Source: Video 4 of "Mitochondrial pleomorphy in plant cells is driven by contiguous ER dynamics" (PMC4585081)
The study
The authors film mitochondria and the endoplasmic reticulum (ER) in living Arabidopsis thaliana seedlings. They vary light, sugar and oxygen, and use mutants, to examine what affects mitochondrial form.

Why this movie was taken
It is part of the description of the shapes mitochondria adopt over time, with the ER imaged in the same cell. The text cites it when discussing plants of the fission-impaired mutant nmt1-2/elm1-1, but the caption gives no genotype, so this is likely rather than certain. The organ is not stated; most imaging in the paper was of mid-hypocotyl cells. Three panels are stacked: top, mitochondria-targeted GFP (green); middle, RFP retained in the ER lumen (red); bottom, the two merged. Confocal time-lapse; the caption gives 8.5 min in total, so about 5 s per frame over 105 frames if evenly spaced (the methods give 3.79 s between images). No clock is printed. Scale bar 10 µm.

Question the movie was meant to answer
How do the shape and position of mitochondria change over time, and how do they relate to the surrounding ER?

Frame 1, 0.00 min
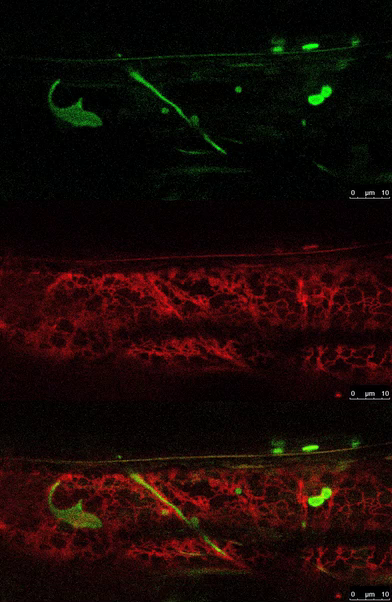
This is probably the thin cortical cytoplasm of an elongated seedling cell, likely in the hypocotyl, squeezed between the wall and a large vacuole. Here the ER, marked by lumenal RFP, forms a polygonal net of tubules, thickened in places into denser bundles. In plant cells, mitochondria and ER are moved mainly by myosins on actin, while mitochondrial size reflects the balance of fusion and fission. ELM1 normally recruits the dynamin-related protein that cuts mitochondria, so without it division is impaired, though not abolished (PMC5666842). The movie asks how the resulting shapes change and whether they follow the surrounding ER.

Matrix GFP shows a very mixed mitochondrial population. One mitochondrion stretches about 30 µm as a thin rod, dimming where it crosses the ER-poor band, and another spreads into a plate over 10 µm across with a curved tail and a short point. Small round ones of 1–2 µm lie nearby. Such giants fit impaired fission, but giant, partly disc-like mitochondria also form in dark-grown Arabidopsis (PMC9010340), and the same paper's movie of a cell recovering from low oxygen shows similar expanded, tapering forms. The rod runs parallel to an ER bundle, so both probably share an actin-lined strand; this does not prove that they are tethered. The plate's tail suggests pulling, but one frame cannot show force or movement. The brightest compact bodies, some beyond the cell edge, are less certainly mitochondria of this cell.

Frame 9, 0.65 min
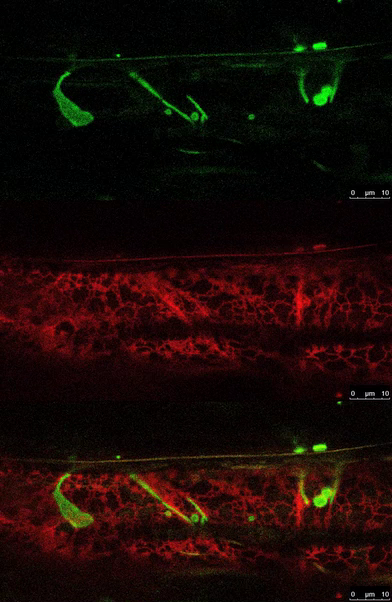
Forces on different parts of single mitochondria are now reshaping them. The long rod stays straight for about 20 s, then its far end kinks and, within roughly 15 s, doubles back into a hairpin while the opposite end barely moves. The tip's pace, around 1 µm/s, fits myosin hauling it onto an oppositely directed actin track, although elastic recoil after release is possible. A break near the bend, beside a small round mitochondrion, can't be excluded, so this is not evidence of fission.

The ER strand along the rod's far end opens into mesh at about the same time, whereas the bundle beside its anchored half persists, suggesting shared tracks more than rigid coupling. The plate absorbs its short point and becomes a club with its tail still held near the cell edge, supporting local pulling on a deformable body. Two more elongated arms appear around the bright bodies, one along an ER strand, probably entering the focal plane. One small round mitochondrion drifts about 8 µm, while those beside the rod hardly move.

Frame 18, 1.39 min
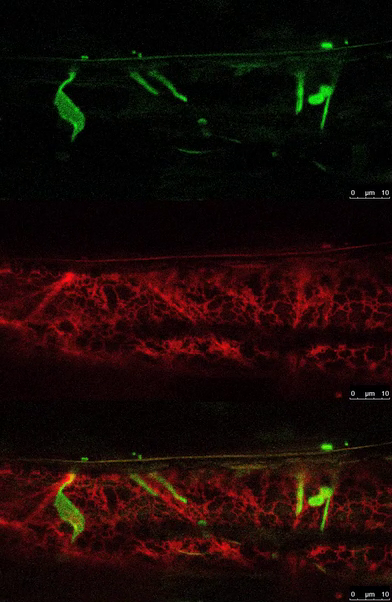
The long mitochondrion now appears to come apart while motor-driven pulling continues. Its hairpin stays continuous around the small round mitochondrion until about 0.90 min, but a narrow neck persists on the anchored straight arm, about 10 µm from its held end, where another small mitochondrion lay until about 0.74 min. By 0.98 min a gap has opened around this neck, and the piece beyond it then slides round the bend after the leading arm. Two parallel rods of roughly 8 and 11 µm remain, while the small mitochondrion at the bend stays behind. A standing neck that then gives way is what opposing pulls, perhaps with residual dynamin-related activity, would produce, though a thin bridge or tubule out of focus could mimic division.

The plate draws a new point from its blunt end and becomes a spindle, so it is being deformed from both ends. A dense ER strand forms to meet its tail at the cell edge but diverges from its body, suggesting a shared actin junction rather than ER moulding. Near the bright bodies, one rod straightens along an ER strand that later loosens, and another extends past them, again showing loose coupling.

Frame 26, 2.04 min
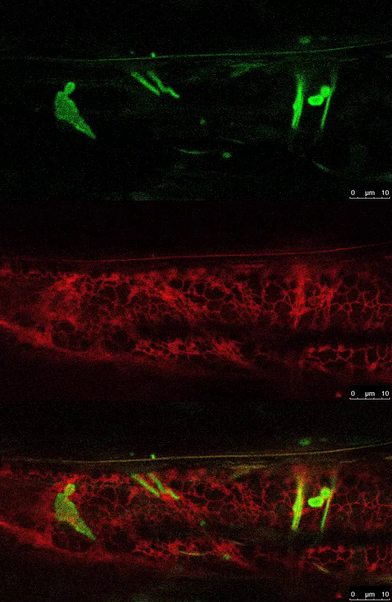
Loss of a pull at one end of the plate-shaped mitochondrion is probably reshaping it while traction continues at the other. The dense ER strand reaching its tail fades into mesh between about 1.47 and 1.72 min; the tail then leaves the cell edge, shortens and rounds into a knob on a narrow neck. That order supports a shared actin anchorage, since membrane tension would reel in a freed tail. The opposite point re-forms and lengthens obliquely by several µm. The neck is still continuous, so this is constriction without division.

The two rods left by the apparent break behave independently: one shortens, then re-extends, while the other retracts slightly and kinks toward it. Beside the bright bodies, another rod grows from about 10 to 15 µm along a dense ER strand, then bulges midway. Its neighbour throws out a faint thread of about 5 µm, tipped by a small bead, from 1.55 min; the bead crosses toward the lower ER strip but is gone by 1.88 min. This resembles a short-lived matrix-filled protrusion pulled at its tip, although a passing small mitochondrion could look similar. A small mitochondrion probably travels about 7 µm into the neighbouring ER strip and stops, showing stop-and-go transport.

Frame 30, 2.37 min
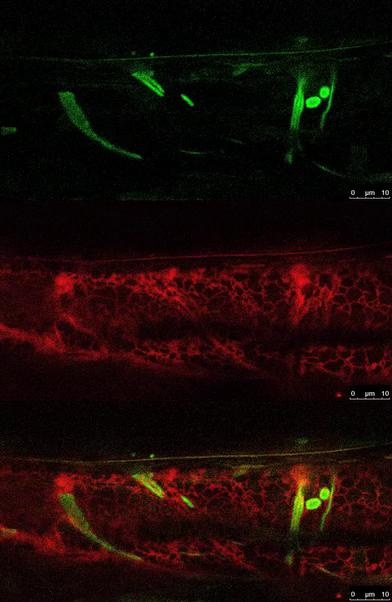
Directed pulling at one end is now drawing the plate-shaped mitochondrion out into a long, tapered form. Its tip advances fairly steadily, about 12 µm in 20 s, crossing a short ER-poor stretch to the next ER strip, while its trailing end shifts only a few µm. The whole mitochondrion lengthens from roughly 15 to 25 µm as its body narrows. That speed of about 0.6 µm/s lies in the range reported for mitochondria carried by myosin-driven streaming (0.6–1.5 µm/s as mean velocities for plant organelles, PMC4591342), with the plate's membrane probably feeding the tail. The knob merges back by about 2.21 min, so its neck was a reversible deformation, not the start of division. Dense ER gathers at the trailing end but does not follow the tip, again arguing against whole-body coupling.

The kinked rod retracts until it lies against its neighbour; fusion remains unproven. A small mitochondrion moves about 7 µm toward them along an ER bundle, opposite to the plate's tip, so traffic is bidirectional. Near the bright bodies, a rod extends a faint foot across the gap, though part may be entering focus.

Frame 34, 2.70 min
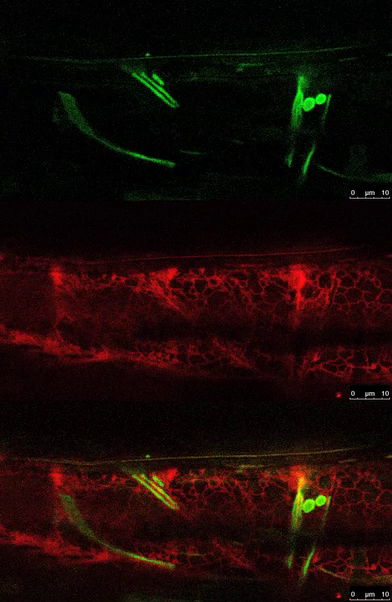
One end of the plate-derived mitochondrion is still being hauled while its blunt end stays held, so its membrane is being redistributed into the tail. The tip advances another 9 µm or so, slower than before (about 0.4 µm/s), and now runs along a longitudinal ER bundle. The whole mitochondrion reaches roughly 34 µm without a visible break.

A small mitochondrion follows the lower ER bundle toward the blunt end, then turns up a narrow ER strand that sharpens there as it arrives. It then fades, probably leaving focus. This junction fits shared actin tracks.

The two bright bodies, joined as a dumbbell until now, stand apart by about 2.45 min, then touch again by 2.70 min. They were probably two swollen mitochondria in contact rather than one, although division followed by renewed contact would look the same.

Another small mitochondrion moves back beside the paired rods as they extend about 5 µm the opposite way. Oppositely oriented actin filaments probably lie close together here, and this close contact shows no clear fusion. Near the bright bodies, a 10 µm segment emerges across the ER-poor gap as the rod above dims and its upper end withdraws. One rod crossing out of focus is likelier than division.

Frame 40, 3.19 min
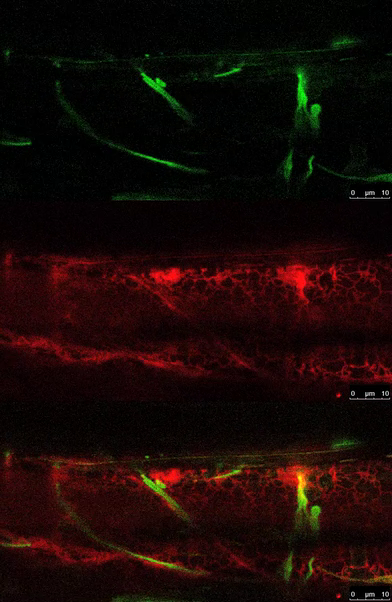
Sustained pulling has now nearly used up the former plate. Its tip advances another 8 µm or so along the ER bundle, at about 0.3 µm/s, while its body thins and its blunt end tapers toward the cell edge. It becomes a continuous thread of roughly 47 µm, so plate and thread are interchangeable forms of one unbroken mitochondrion.

The reverse change happens in the foot of the long rod near the bright bodies: between 3.02 and 3.11 min it spreads into a small plate, still faintly joined to the rod. Matrix and membrane probably flow into it as local tension drops. The two bright bodies press together, and by 3.11 min one knob sits on a broad, dimmer stalk. This makes them likelier mitochondria of this cell than I first allowed, though fusion and overlap look alike here.

The ER strand beside that rod withdraws into a dense patch while the rod still spans the gap, so the mitochondrion keeps its shape without matching ER. The paired rods slide about 5 µm inward, closely overlapped.

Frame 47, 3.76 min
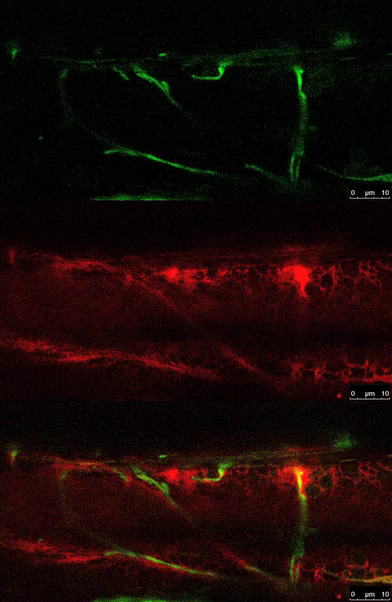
Transport along ER-lined routes is now dominating. From about 3.35 min a segment appears beyond the paired rods and advances across the ER-poor gap, about 18 µm in 25 s (0.7 µm/s). It follows a diagonal ER strand that was already there, as expected if both use one actin cable. A faint link still seems to join it to the pair at 3.60 min, but by 3.68 min a clear gap separates them. It may have been pinched off or have slipped out of the pair, and a connection too thin or out of focus would look the same, so division isn't shown.

Another rod travels about 20 µm along the lower ER bundle at roughly 0.7 µm/s, and by 3.76 min lies over the long thread. Fusion is possible but unproven. The thread's middle dims and its trailing end bends along the cell edge while its tip creeps only a few µm, so the two ends are probably on different tracks.

Near the bright bodies, the small plate narrows back to a rod by 3.35 min and the knob fades. A slender column then spans the gap, probably because tension returned, though focus may contribute.

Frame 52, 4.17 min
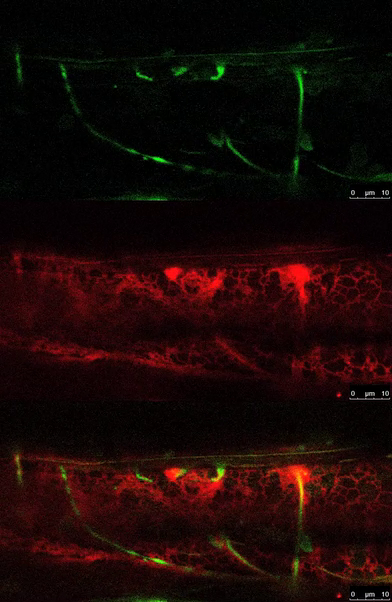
The diagonal actin route, still lined by ER, now carries a second mitochondrion. At 3.84 min a rod stretches continuously from the cell edge into the ER-poor gap; by 3.92 min a gap has opened behind it, leaving a stub of about 5 µm exactly where its upper part lay. The freed end travels about 17 µm in 15 s, at first with a short rod beside it, and the mitochondrion parks on the lower ER strand by 4.09 min. Steps of 1.5–2 µm/s fit myosin hauling perhaps helped by elastic recoil. This could be separation under tension, but the stub may be another rod that merely overlapped. The earlier segment disappears at the base of the gap-spanning column as a knob appears there; the knob then thins away, consistent with fusion or simple overlap.

The rod over the long thread condenses into a bright patch, then shrinks as the arc to the cell edge brightens. Fusion could share matrix GFP this way, but refocusing could too. The thread becomes beaded without visibly breaking.

The upper ER bundle opens into mesh and the upper diagonal strand fades after the rod passes, while the lower strand persists, again suggesting shared tracks with only loose coupling.

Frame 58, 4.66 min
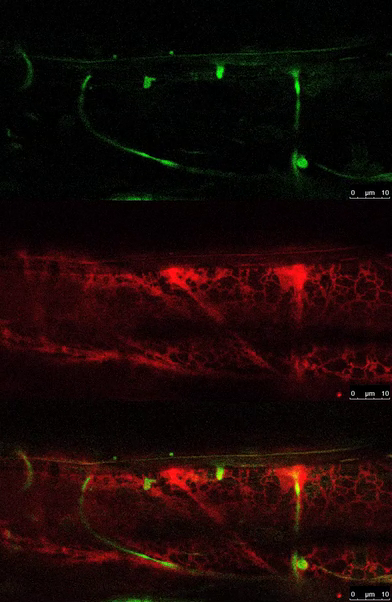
The diagonal ER strand and its mitochondrial traffic now separate in time. The parked rod slides down the lower strand from about 4.25 min, leaves only short segments in focus, and is gone by 4.66 min. Meanwhile the upper strand re-extends from the dense ER patch and by 4.58 min nearly rejoins the lower one, with no mitochondrion visible along it. The actin cable probably persisted while ER left and returned, though ER moving in and out of focus could contribute.

The long thread's trailing end swings about 7 µm along the cell edge and curls inward, mostly after 4.50 min, suggesting its anchorage moved or was released. Its beads largely smooth out without visible breakage, so the beading was reversible.

A faint round mitochondrion slides about 5 µm to the column's base by 4.33 min, before the rod disappears, so it is not that rod balled up. Under the upper cell edge, one short mitochondrion folds into a V, then a compact knob, as its neighbour fades; fusion is possible but unproven.

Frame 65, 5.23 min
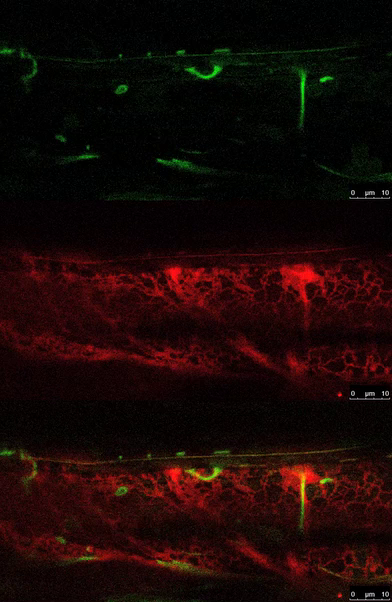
The long thread has now lost its remaining hold on the upper cell edge, probably letting stored tension and motor pulling draw it into the lower ER strip. Its trailing end drops about 8 µm by 4.90 min, and by 5.07 min the arc is gone and a doubled-back rod lies along the bundle. This favours release over a moved anchor. The fold slides onward, then blurs into a shorter segment; breakage or loss of focus could explain the missing length.

Under the upper edge, one compact knob unfolds into a U of about 10 µm, so its compaction was reversible. The other rounds into a small ring, either a true doughnut or a curled rod, and drifts several µm.

The column withdraws its foot, while the round mitochondrion at its base disappears after 4.90 min without visibly joining it. A short rod emerges at its top and moves away; passing behind it is as plausible as division. The upper diagonal ER strand dissolves into mesh as the lower persists, again showing independent ER remodelling.

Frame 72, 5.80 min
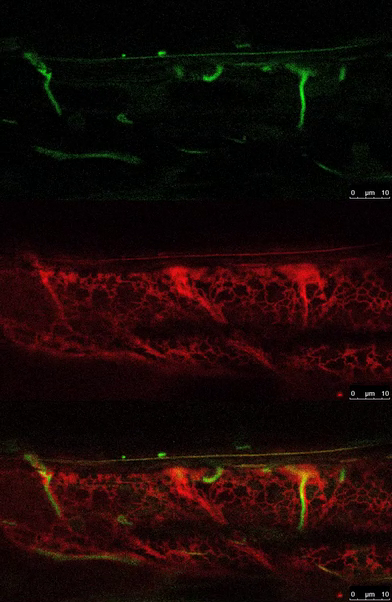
A mitochondrion near the upper cell edge is now being drawn inward, probably by myosin. Its curled end straightens from about 5.56 min, and it reaches roughly 17 µm by 5.80 min. At 5.64 min an ER strand already runs beyond its tip, which then advances along that strand, supporting a shared actin route.

In the lower strip, a small round mitochondrion meets a rod of about 12 µm by 5.56 min and is no longer distinct by 5.72 min, leaving one continuous mitochondrion about 26 µm long. Fusion of the small one could not supply that length: most of the gain comes from a broad, dim mitochondrion behind the rod that sharpens and joins it end to end. Two fusions, or one long mitochondrion settling into focus as the small one slides over it, would both fit.

The ring grows a short tail as it drifts inward, so a curled rod is now likelier than a closed doughnut. The U extends an arm, then shortens to a hook beside a dim body; separation isn't proven.

The upper diagonal ER strand rebuilds from its dense patch by 5.64 min without a mitochondrion along it, while the column stays put, so ER can extend independently.

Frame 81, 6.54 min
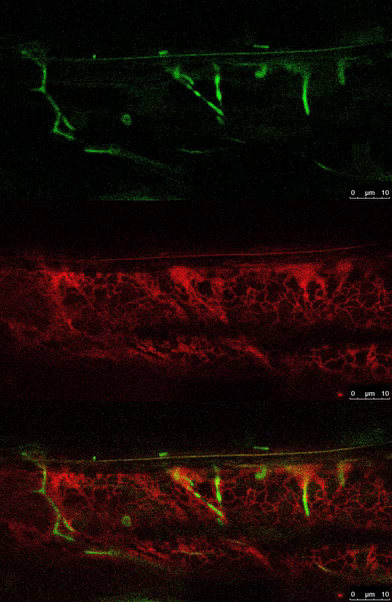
Motors are probably drawing several mitochondria inward from the upper cell edge at once. The upper diagonal ER strand, empty at 5.80 min, now carries one: a rod emerges from the dense ER patch by 6.05 min, and its tip advances about 11 µm in 20 s, fitting myosin on a persistent actin cable. The rod then becomes beaded without clearly breaking. Beside it the U straightens to about 9 µm, and the two tips converge, but fusion isn't shown.

The inward-drawn mitochondrion at the far end forks by 6.21 min, and its lower arm kinks into a foot. Pulling on two tracks could draw out such a branch, though a folded or overlapping rod could look the same. The column retracts several µm as its ER opens into mesh.

The ring reabsorbs its tail and stays closed from 6.05 min, so a curled rod becomes less likely; a true doughnut or a flat disc with a thin centre, as reported in dark-grown Arabidopsis (PMC9010340), would both fit. Both ends of the lower mitochondrion slide more than 10 µm the same way, so its parts travel together. Yet its trailing half is two to three times brighter, with a sharp step at a small swelling. Leaving focus could dim the leading half, but unshared matrix GFP would argue against full fusion.

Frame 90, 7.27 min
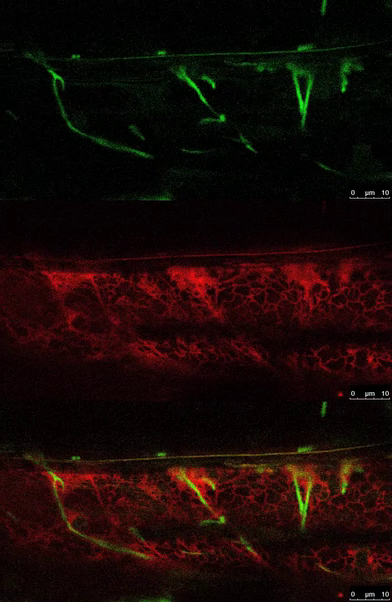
Sustained one-ended pulling, probably by myosin, is stretching the forked mitochondrion into a thread. Its two arms close together by 6.87 min, so the fork was more likely a fold or overlap than a stable branch. Its tip then advances about 0.5 µm/s along the lower ER strip, taking it to nearly 40 µm, while its upper end curls into a hook near the cell edge.

The beaded mitochondrion thins as segments appear beyond it on the lower diagonal strand. Faint traces between them suggest matrix moving through narrow necks, though separate mitochondria remain possible. The former U leaves the cell edge, kinks against this route by 7.19 min and becomes a knob with a foot; fusion is unproven.

A second rod joins the column by 7.03 min, and their tips converge into a V, probably on one actin track. The lower mitochondrion fades progressively, consistent with leaving focus. The ring becomes an oblique rod only at 7.27 min, within about 5 s: tilting of a flat ring or disc as it starts to move is the simplest reading, though opening or collapse could also explain it.

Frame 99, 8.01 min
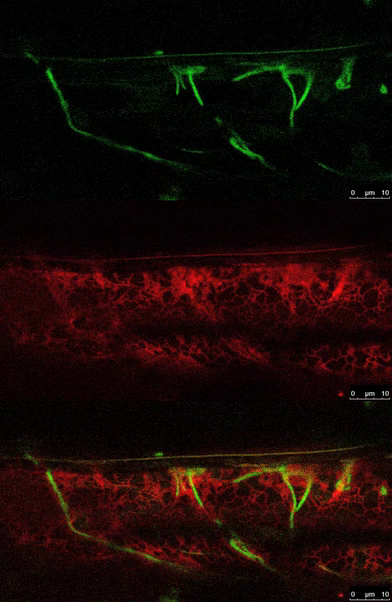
Tension along the diagonal route builds and is then lost, which best explains why its mitochondrial chain stretches and separates. The knobbed tip straightens from 7.52 min, giving a nearly continuous line of about 36 µm across the ER-poor gap by 7.68 min. After 7.85 min the upper portion withdraws toward the cell edge and the lower portion bunches into a doubled body. Snapping of a thin neck could cause such recoil, but sliding apart of overlapping mitochondria is equally possible. The upper ER strand weakens over the same period and has lost about a third of its signal by 8.01 min, so a change in the shared track may contribute, though it does not clearly come first.

The forked thread's hook straightens as its tip advances, probably supplying slack. The former ring, narrow and apparently doubled at 7.36 min, travels about 17 µm beside the thread, then disappears near its tip; fusion or focus could explain this. The thread reaches nearly 50 µm and separates visibly from a stub at the cell edge.

The V becomes a Y because the former column's tip slips back along its neighbour: at 7.60 min the two tips lie side by side, and from 7.68 min one is a short prong beside the other's longer stem. This favours alignment on one track over fusion. Farther along, a mitochondrion curls as a dense ER strand forms beside it.

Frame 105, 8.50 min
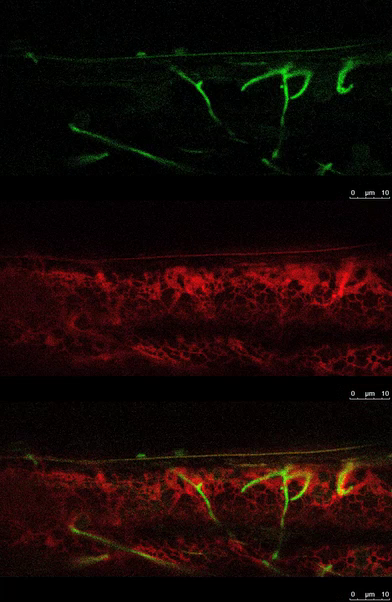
Motor pulling and lost holds are probably reeling the long thread inward along its own path. From its free upper end, the roughly 16 µm arm shortens at about 0.7 µm/s, yet the bend stays put, so the trailing part slides around a fixed corner, probably an actin junction. By 8.34 min almost none of the arm remains.

On the diagonal route, the doubled body straightens by 8.17 min and moves down, so its bunching was reversible. The upper mitochondrion gathers into a Y, then absorbs most of one arm as its stem thins across the ER-poor gap; rejoining isn't shown.

Near it, the stem left by the former V buckles, straightens, then advances about 8 µm, mostly after 8.34 min, drawn thin behind a terminal knob. The arm beside it bows outward and its tip slides back along the stem. From 8.09 min a narrow dark gap separates them, so the two are neighbours rather than one branched mitochondrion, yet the tip stays within about 1 µm, as if held near the same track. Farther along, the curled mitochondrion opens into a hook beside a persistent dense ER strand, so mitochondrial shape again changes without matching ER remodelling.

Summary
Motors, probably myosins on actin, pull at parts of large mitochondria while other parts stay held, so transport and shape change are one process. The authors' caption credits the moving ER with the pulling; nothing here reports force or actin, so the motor reading is an inference. A plate-shaped mitochondrion loses a hold by 2.04 min and is drawn from about 15 to 25 µm by 2.37 min, then into a continuous thread of roughly 47 µm by 3.19 min. The thread beads reversibly around 4.17 min and loses its cell-edge hold by 5.07 min. A second thread repeats this stretching from 5.56 to 8.01 min, then its trailing arm slides round a fixed bend.

Other mitochondria curl, unfold, pair and cross the ER-poor gap, at about 0.3–2 µm/s. The ER meanwhile switches between mesh, bundles and dense patches. Several contacts and separations occur (notably near 0.98, 2.45, 3.68, 3.92, 5.72 and 7.85 min), but focus and overlap leave fusion and division unproven. The best candidate for division is at 0.98 min, where a neck persists before the gap opens. Such giants fit ELM1 loss, but the genotype is unconfirmed and giant mitochondria also form in dark-grown Arabidopsis (PMC9010340) and appear in the paper's low-oxygen recovery movie.

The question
Partly answered. The movie shows clearly that mitochondrial shape is dynamic and reversible: the plate at 0.00 min is a tapered club at 2.37 min and a thread by 3.19 min. Position changes in bursts, in both directions, often with one end held.

The relation to ER is loose. Mitochondria often follow ER strands (4.17, 5.80 min), but the plate's tip crosses an ER-poor stretch (2.37 min), and the diagonal ER strand extends without a mitochondrion (5.80 min) before one uses that route (6.54 min). Shared actin tracks explain this best, but actin is unlabelled. A single focal plane cannot establish tethering, or show whether ER marks division sites, as it often marks constrictions in moss (PMC4688345).

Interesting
1. Dense ER patches sit beside the held upper ends of mitochondria (2.37 min, and at the column at 4.17 and 5.80 min). They could mark actin nodes or ER–mitochondrion anchors. The association is fairly clear, the cause uncertain. Label actin and contact-site proteins, then apply latrunculin or disrupt myosin XI.

2. The stretched thread beads near 4.17 min, then smooths out. Tension may cause membrane pearling without division, though uneven focus could mimic beads, and in fibroblasts with red dyes illumination alone produces pearled mitochondria (PMC11853634); I am moderately confident. Fast z-stacks with an outer-membrane marker, lower laser doses, laser cutting of the thread and matrix photoactivation would test shape, tension and continuity.

3. Faint short streaks in the lower strip stay almost in place from 0.00 to 8.50 min (the clearest within about 0.5 µm) while neighbours move many µm. They could be firmly anchored mitochondria or fluorescence from the wall or another layer. Their immobility is fairly clear, their identity is not. Image seedlings without GFP, and co-stain with a mitochondrial dye.

